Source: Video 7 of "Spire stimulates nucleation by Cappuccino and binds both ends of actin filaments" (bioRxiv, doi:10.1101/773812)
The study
The authors attach the N-terminal half of Spir (SpirNT), which contains its KIND and four actin-binding WH2 domains, to beads, and use TIRF microscopy to watch purified actin polymerise around them, with or without the C-terminal half of the formin Capu (CapuCT) and profilin.

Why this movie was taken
It is the condition with neither profilin nor CapuCT. There are no cells; purified proteins are in a flow chamber. Streptavidin beads, 100 nm in diameter, carry biotinylated SpirNT and mCherry-biotin (green channel, marks the beads). Actin is 600 nM, 20% labelled with Oregon Green (shown in magenta); the low concentration limits spontaneous nucleation and pointed-end growth. Green-magenta overlap looks white. Single panel after a title card. According to the legend, a white arrow indicates the tracked filament. Scale bar 5 µm. The printed clock reads 02:04 at the end, probably min:s; frame interval not stated.

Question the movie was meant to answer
How do actin filaments behave at and near a SpirNT-coated bead when profilin and CapuCT are absent?

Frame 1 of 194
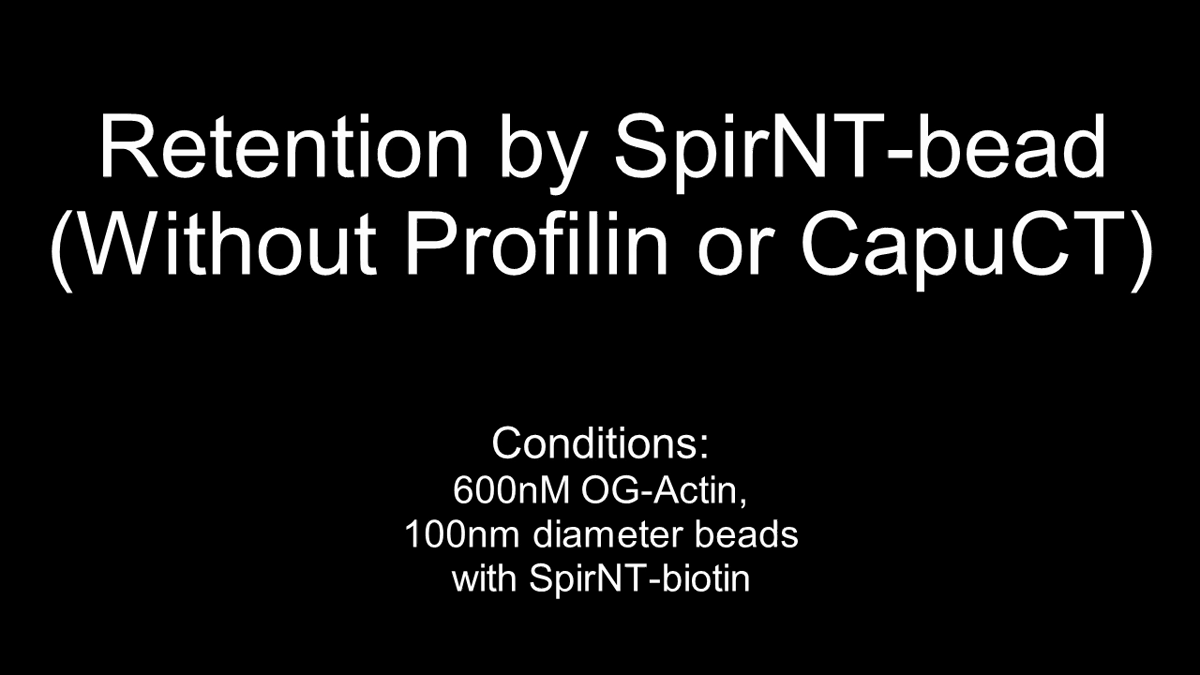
Spir assembles actin through four tandem WH2 domains, each able to bind an actin monomer, so a cluster of them can gather subunits into a nucleus. In other work, Spir's WH2 region also binds filament barbed ends and slows their growth, and it can sever filaments. Its KIND domain normally recruits the tail of Capu, a formin that stays on the barbed end while subunits add, and Capu's FH1 domain feeds it profilin-actin. Here both partners are missing, so SpirNT on the bead must act on actin alone.

With 600 nM actin, free barbed ends should elongate slowly, by roughly a micrometre per minute on published rate constants, while pointed ends sit near their critical concentration and barely change. Where new length appears therefore indicates polarity. A filament held by its pointed end or side should extend at its free barbed end, whereas one held by its barbed end should either stall or grow by inserting subunits at the bead.

No beads or filaments are in view yet: this frame is a title card giving the conditions. Its word "retention" suggests that a filament stays attached to a bead, but which part is held, and whether the filament still grows, remains to be shown.

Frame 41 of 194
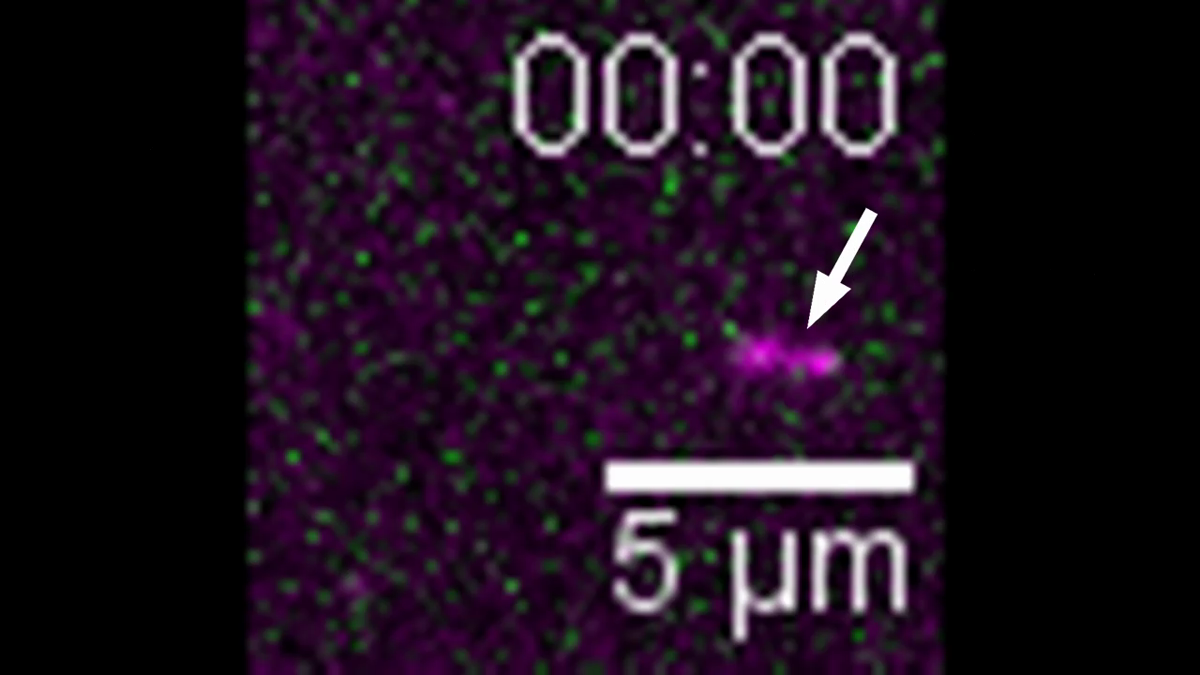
A short actin filament already exists when the clock starts, so its nucleation happened earlier and this frame cannot show whether SpirNT made it. The arrowed filament spans roughly 1.5–2 µm, or some 550–750 subunits at the known 370 per µm. If its barbed end was free, it would have needed about two minutes to grow this long at this actin concentration.

No bead can be identified on it with confidence: the mCherry signal along the filament is no stronger than the speckle across the field, so neither end can yet be called attached. It may have nucleated spontaneously and could meet a bead later, or it may already be held by one too dim to pick out.

The filament is brighter toward each end than in the middle. With only 20% of the actin labelled, and TIRF lighting only what lies near the glass, this probably reflects random labelling or a middle segment lifted off the surface, and does not reveal polarity.

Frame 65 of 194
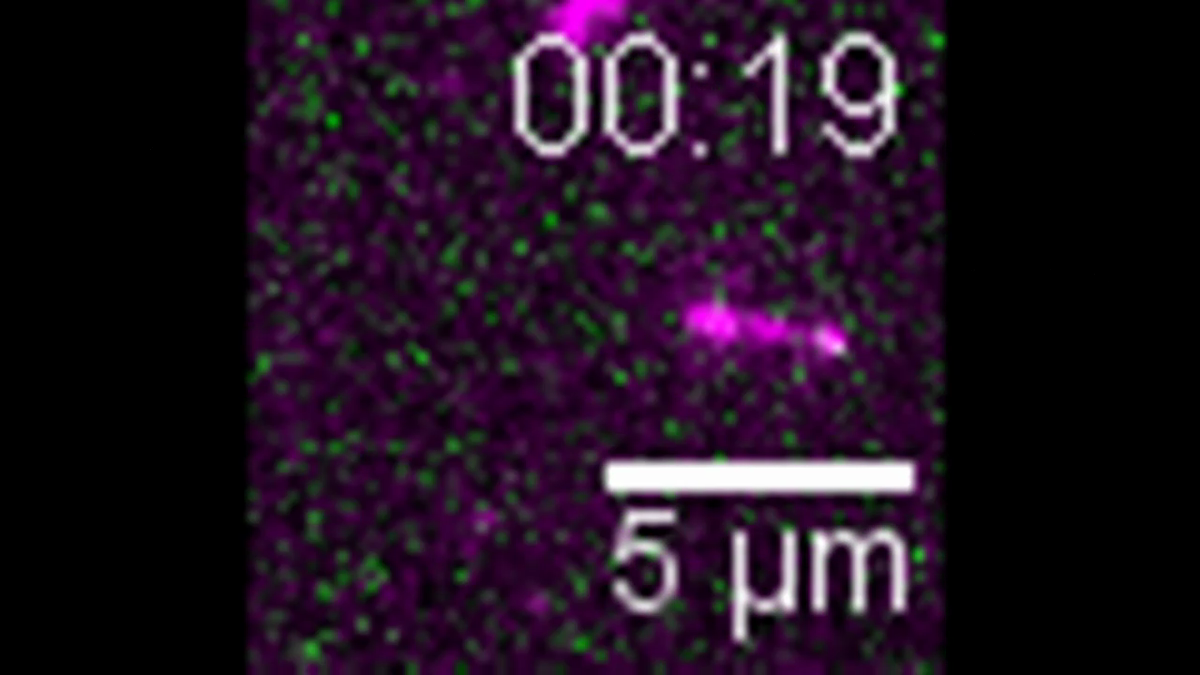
A SpirNT bead now appears to hold the filament by one end. From about 6 s, an mCherry spot recurs at the end nearer the scale bar's right side and keeps overlapping the actin, while the opposite end swings from one side to the other. That pivoting fits a tether at a single point, with thermal motion moving the rest. It strengthens the earlier possibility that a dim bead was already attached, but does not show that SpirNT nucleated the filament.

The filament also lengthens steadily from about 1.7 to 2.5 µm, with the bead staying at its end, so attachment has not stopped assembly. This gain is roughly three times that expected of a free barbed end in 19 s, so the effective actin concentration or the clock's time base may differ from what I assumed.

Growth appears to be at the free tip, which would mean a pointed-end tether. One patch of actin stays about 1.1 µm from the bead. A brighter one appears at the tip by 6 s and then stays about 1.9 µm from the bead while actin extends beyond it. Insertion at the bead should have carried both patches outward, but the distances are still short.

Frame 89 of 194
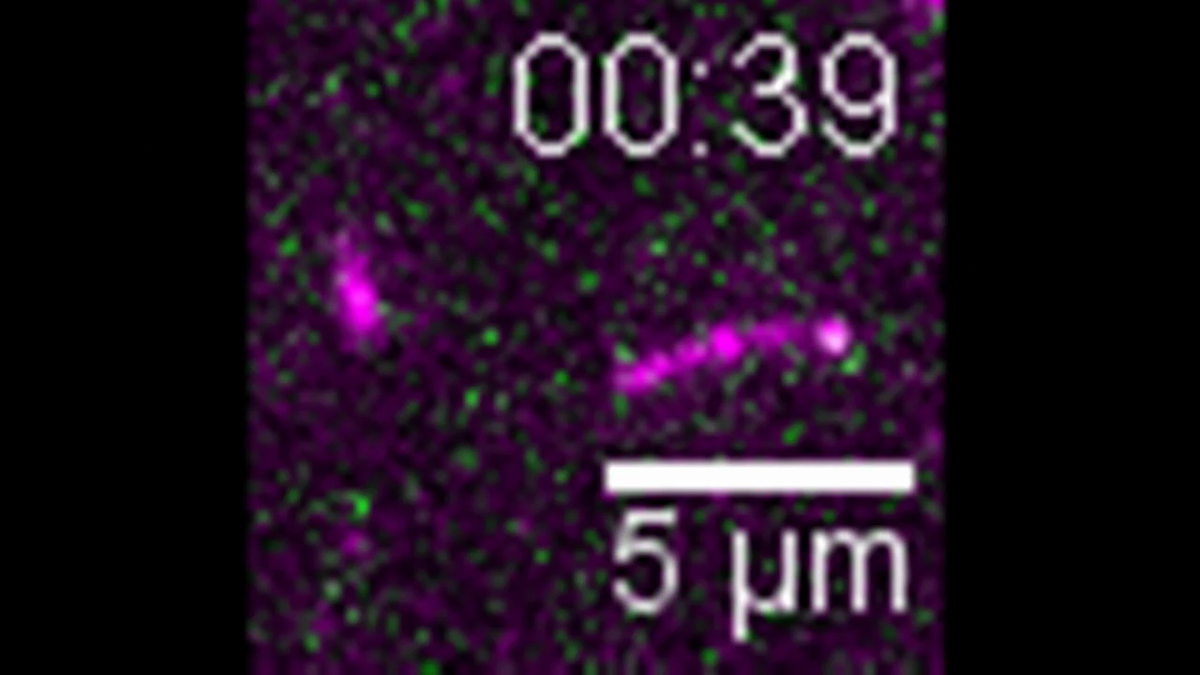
The filament keeps growing at its free tip while the SpirNT bead holds the opposite end, so the bead probably holds the pointed end and leaves the barbed end open. A bright patch serves as a landmark: it stays about 1.8 µm from the bead, while the stretch beyond it lengthens from roughly 0.7 to 1.9 µm. A fainter patch at about 1.1 µm also stays put. Insertion at the bead would have pushed both outward.

The filament swings about the bead and reaches about 3.7 µm without detaching or visibly breaking, although SpirNT can sever filaments in other work. The WH2 cluster is probably providing the grip, since KIND's partner Capu is absent.

The gain is about four times that expected of a free barbed end, if the clock reads min:s. A second short piece of actin may visit in this interval. At 0:29 the outer part is broad and smeared, and at 0:31 a stub reaches about 1.4 µm from the bead at an angle to the filament, then is gone by 0:33. It was probably a short free filament diffusing past, or one the bead held only briefly. The tethered filament shows no lasting step in length across the visit, which disfavours annealing.

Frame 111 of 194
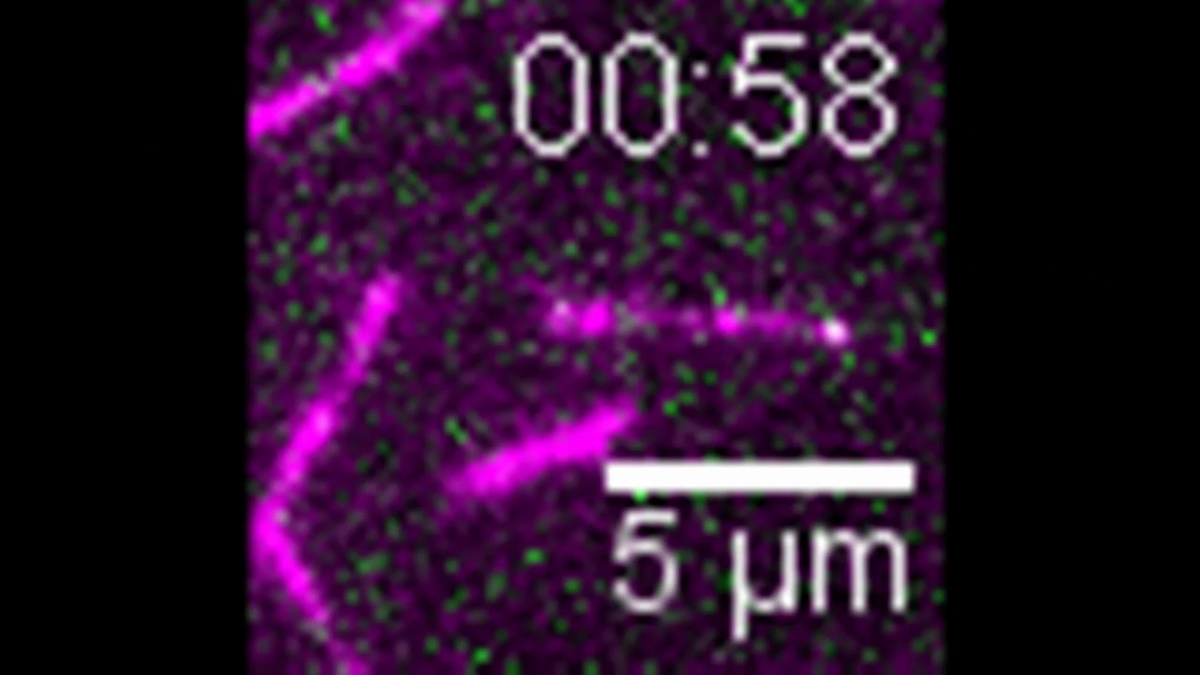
The filament keeps adding actin at its free tip while the SpirNT bead holds the other end, which supports pointed-end retention with an open barbed end. The bright patch stays about 1.8 µm from the bead, while the segment beyond it lengthens from about 1.9 to 3.0 µm. The bead-bound end stays in place as the distal part swings and bends, so the grip withstands thermal motion.

Since the clock started, the filament has gained about 1 µm every 18 s, reaching roughly 4.8 µm. That steadiness, with a fixed inner segment, fits subunit addition better than slack settling near the glass. The rate still exceeds the expected one several-fold, so the effective actin concentration or the clock's time base may differ from what I assumed.

Brighter filaments come and go nearby, probably diffusing through the TIRF layer untethered. They may be small bundles, or single filaments that have bleached less because they spend little time in the light. At 0:46 the end of one meets the tethered filament's tip at a bend, but by 0:48 it lies about 2 µm away and the length has not jumped. This was a passing contact, so growth is probably by subunit addition rather than annealing.

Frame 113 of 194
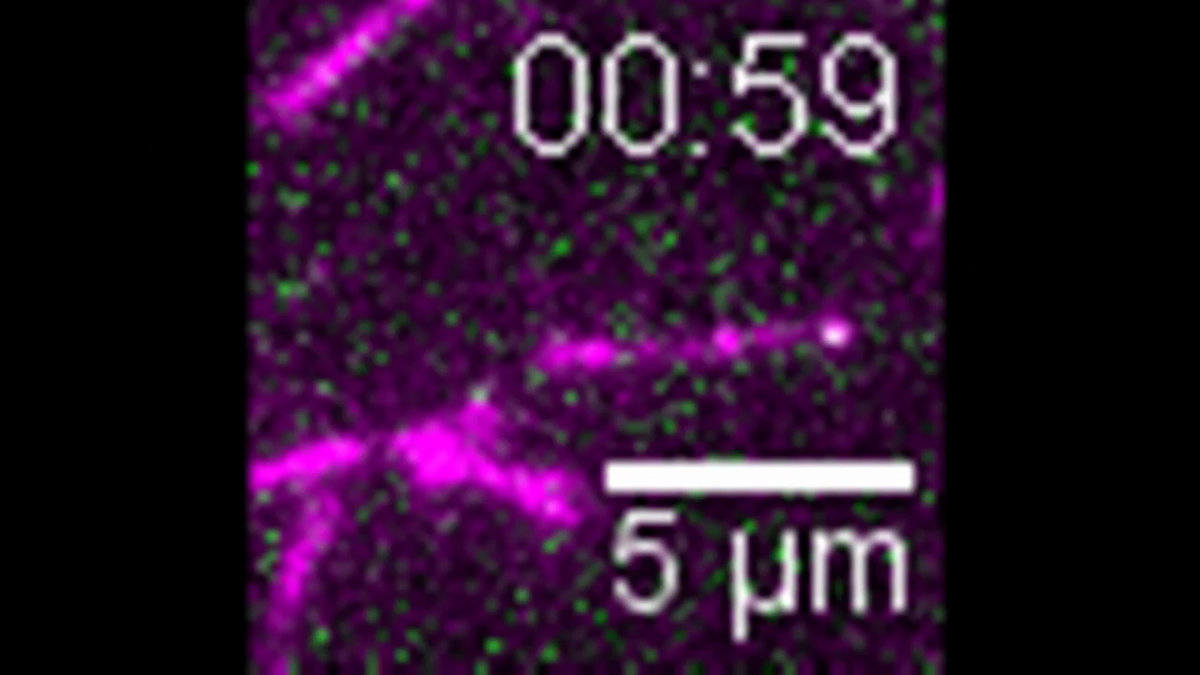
The SpirNT bead keeps its grip while the filament pivots around it. In about a second the free end swings roughly 0.7 µm and the mCherry spot stays fixed on the opposite end. Both bright patches, about 1.8 and 3.9 µm from the bead, turn with the filament at unchanged distances, so they are parts of one fairly stiff filament. A faint mCherry overlap near the free tip has gone, whereas the one at the bound end persists, giving no sign of a second bead capping the growing end. Growth at the earlier rate would add at most about 0.1 µm, too little to resolve here.

The brighter neighbouring filaments rearrange far more, and several now overlap in a bright junction. This is probably diffusion and crossing; branching is unlikely, as no Arp2/3 complex is listed, though bundling is possible. About a micrometre still separates them from the tethered filament's tip, so no annealing is seen.

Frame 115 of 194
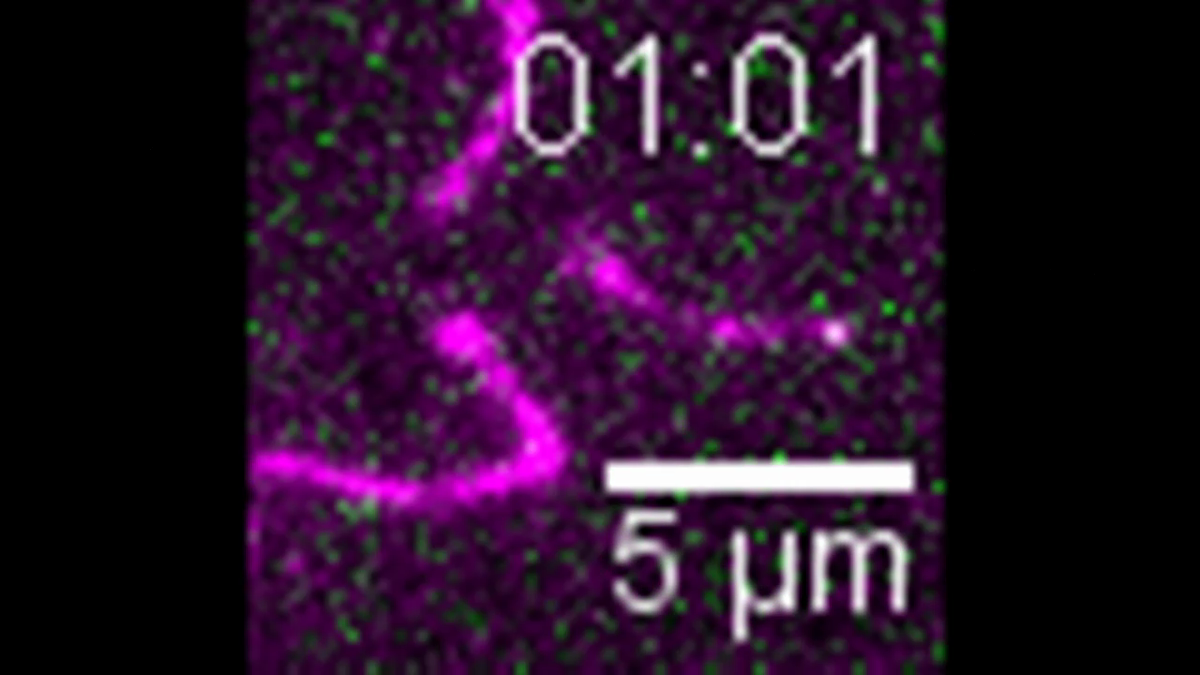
The filament bends as well as pivots while the SpirNT bead holds its end, so my "fairly stiff" was too strong: it behaves as a semiflexible polymer. In about 2 s the free tip sweeps nearly 2 µm, mostly because the outer half turns by about 30° beyond the patch at 1.75 µm, while the inner segment and bead hardly move. Thermal motion is enough to explain this, since unstabilised actin has a persistence length near 10 µm in other work. The grip survives the swing, and the contour stays near 4.7 µm. Growth at the earlier rate would add only 0.1 µm.

The crowded junction nearby has opened into a hook, which supports temporary crossing over a stable branch. The hook turns too sharply for a single relaxed filament, so it may be two overlapping ends or a filament snagged at the bend. The nearest neighbour is about 2 µm from the tethered tip, so again no annealing is seen.

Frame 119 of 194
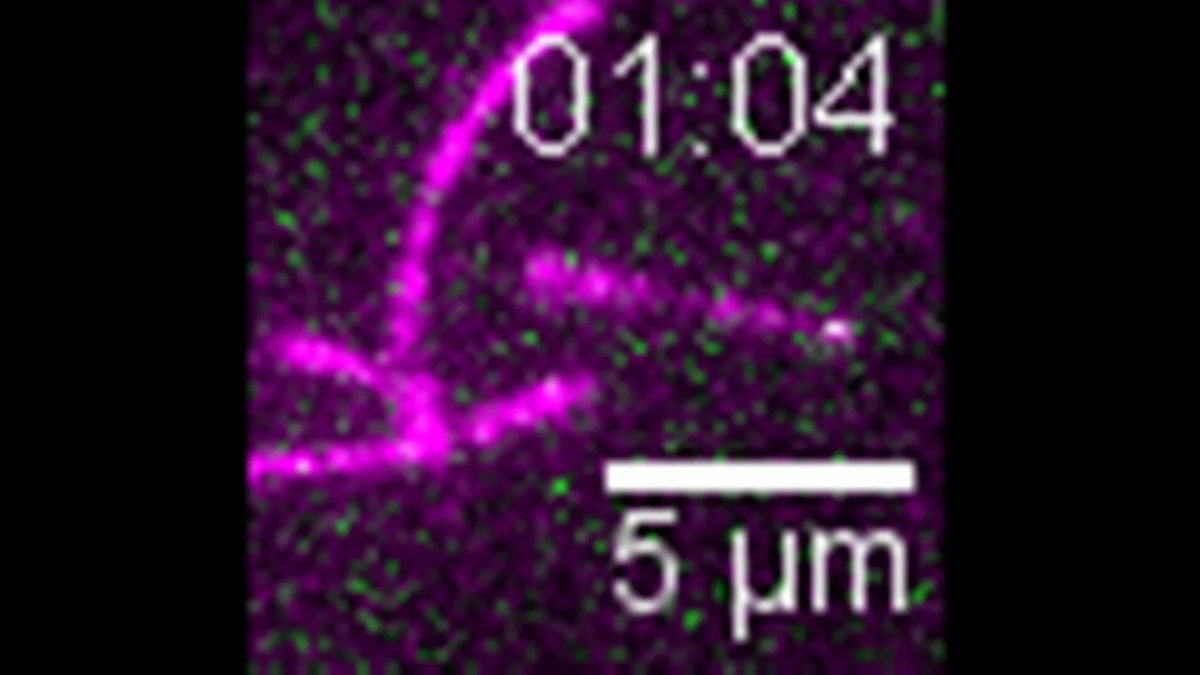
The SpirNT bead holds the filament through another swing while the filament straightens. At 1:03 its outer half is still angled away from the bead-proximal segment, but by 1:04 the contour is nearly straight and the tip has swung by more than a micrometre. The patches remain about 1.8 and 3.9 µm from the bead, so no insertion at the bound end is detectable. The contour is now about 5 µm, consistent with continued slow addition at the free barbed end, although this short interval alone cannot prove growth.

At 1:03 a neighbouring filament passes within about a micrometre of the tip, then moves off without visibly joining it, which further disfavours annealing as the source of length.

The hook has resolved into separate filaments that cross again about a second later. Overlapping ends now seem likelier than one sharply bent filament, and the quick rearrangement fits thermal motion through the TIRF layer better than stable branching or bundling.

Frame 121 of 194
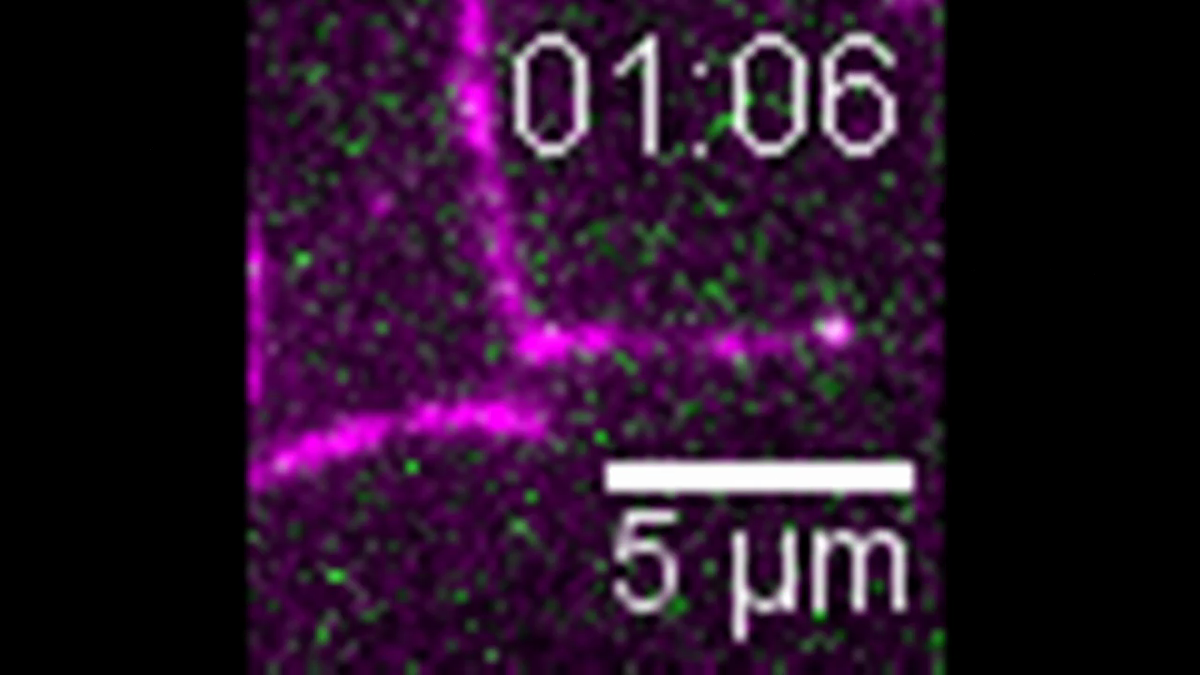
The tethered filament's free tip again meets the end of a neighbouring filament, as it did briefly at 0:46. While SpirNT's bead holds its end in place, the filament pivots by about 15° and its tip moves more than a micrometre. The neighbour's nearest end shifts about 2 µm to the same spot, so both filaments contribute to the encounter, probably by thermal motion.

This contact does not yet show annealing. The two filaments meet at a corner of nearly 80°, whereas annealed ends should run on as a gentle curve, so an overlap of ends within the TIRF layer is likelier. If they stay joined and the corner straightens, that reading would need revising. No mCherry spot as strong as the tethering bead marks the corner, which gives no sign of a second bead linking them.

The filament is near 5.3 µm with its patches about 1.7 and 4.0 µm from the bead, so no growth is resolvable over this step. The other crossing has come apart, again arguing against a stable branch.

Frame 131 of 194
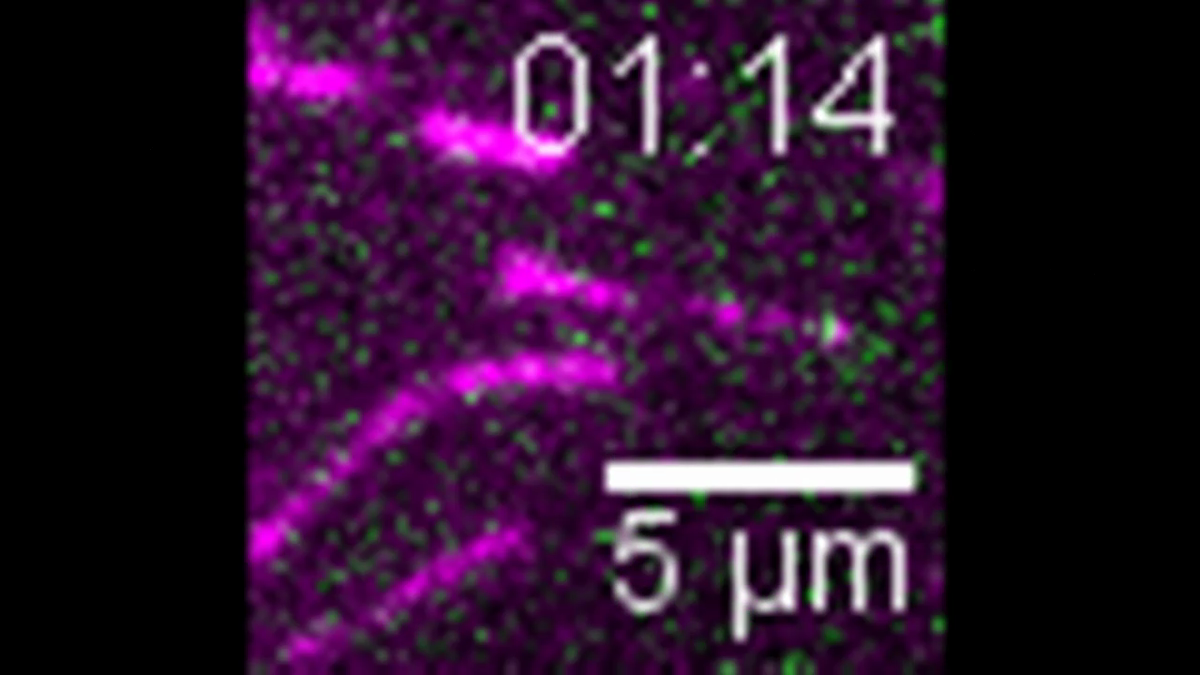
The tethered filament separates from its neighbour within about 2 s, so last note's contact was a passing overlap and not annealing. The two ends are clearly apart at 1:08. A second filament brushes close to the tip at 1:09 and also leaves without joining.

SpirNT's grip then withstands the largest swing in this series so far: between 1:09 and 1:11 the filament turns by 40° or more, carrying its tip about 4 µm, before curving at 1:13 and straightening again by 1:14. The bead-bound end stays put throughout. The mCherry spot nearly disappears at 1:13 but is back at the same pivot by 1:14, so a momentary shift in the bead's depth, or noise in a dim signal, is likelier than detachment or lasting fading.

The filament reaches about 5.7 µm, up from 5.3 µm, close to the gain expected from its earlier rate. The patches remain about 1.8 and 3.9 µm from the bead, so the added length again lies toward the free end, supporting barbed-end growth with the pointed end retained.

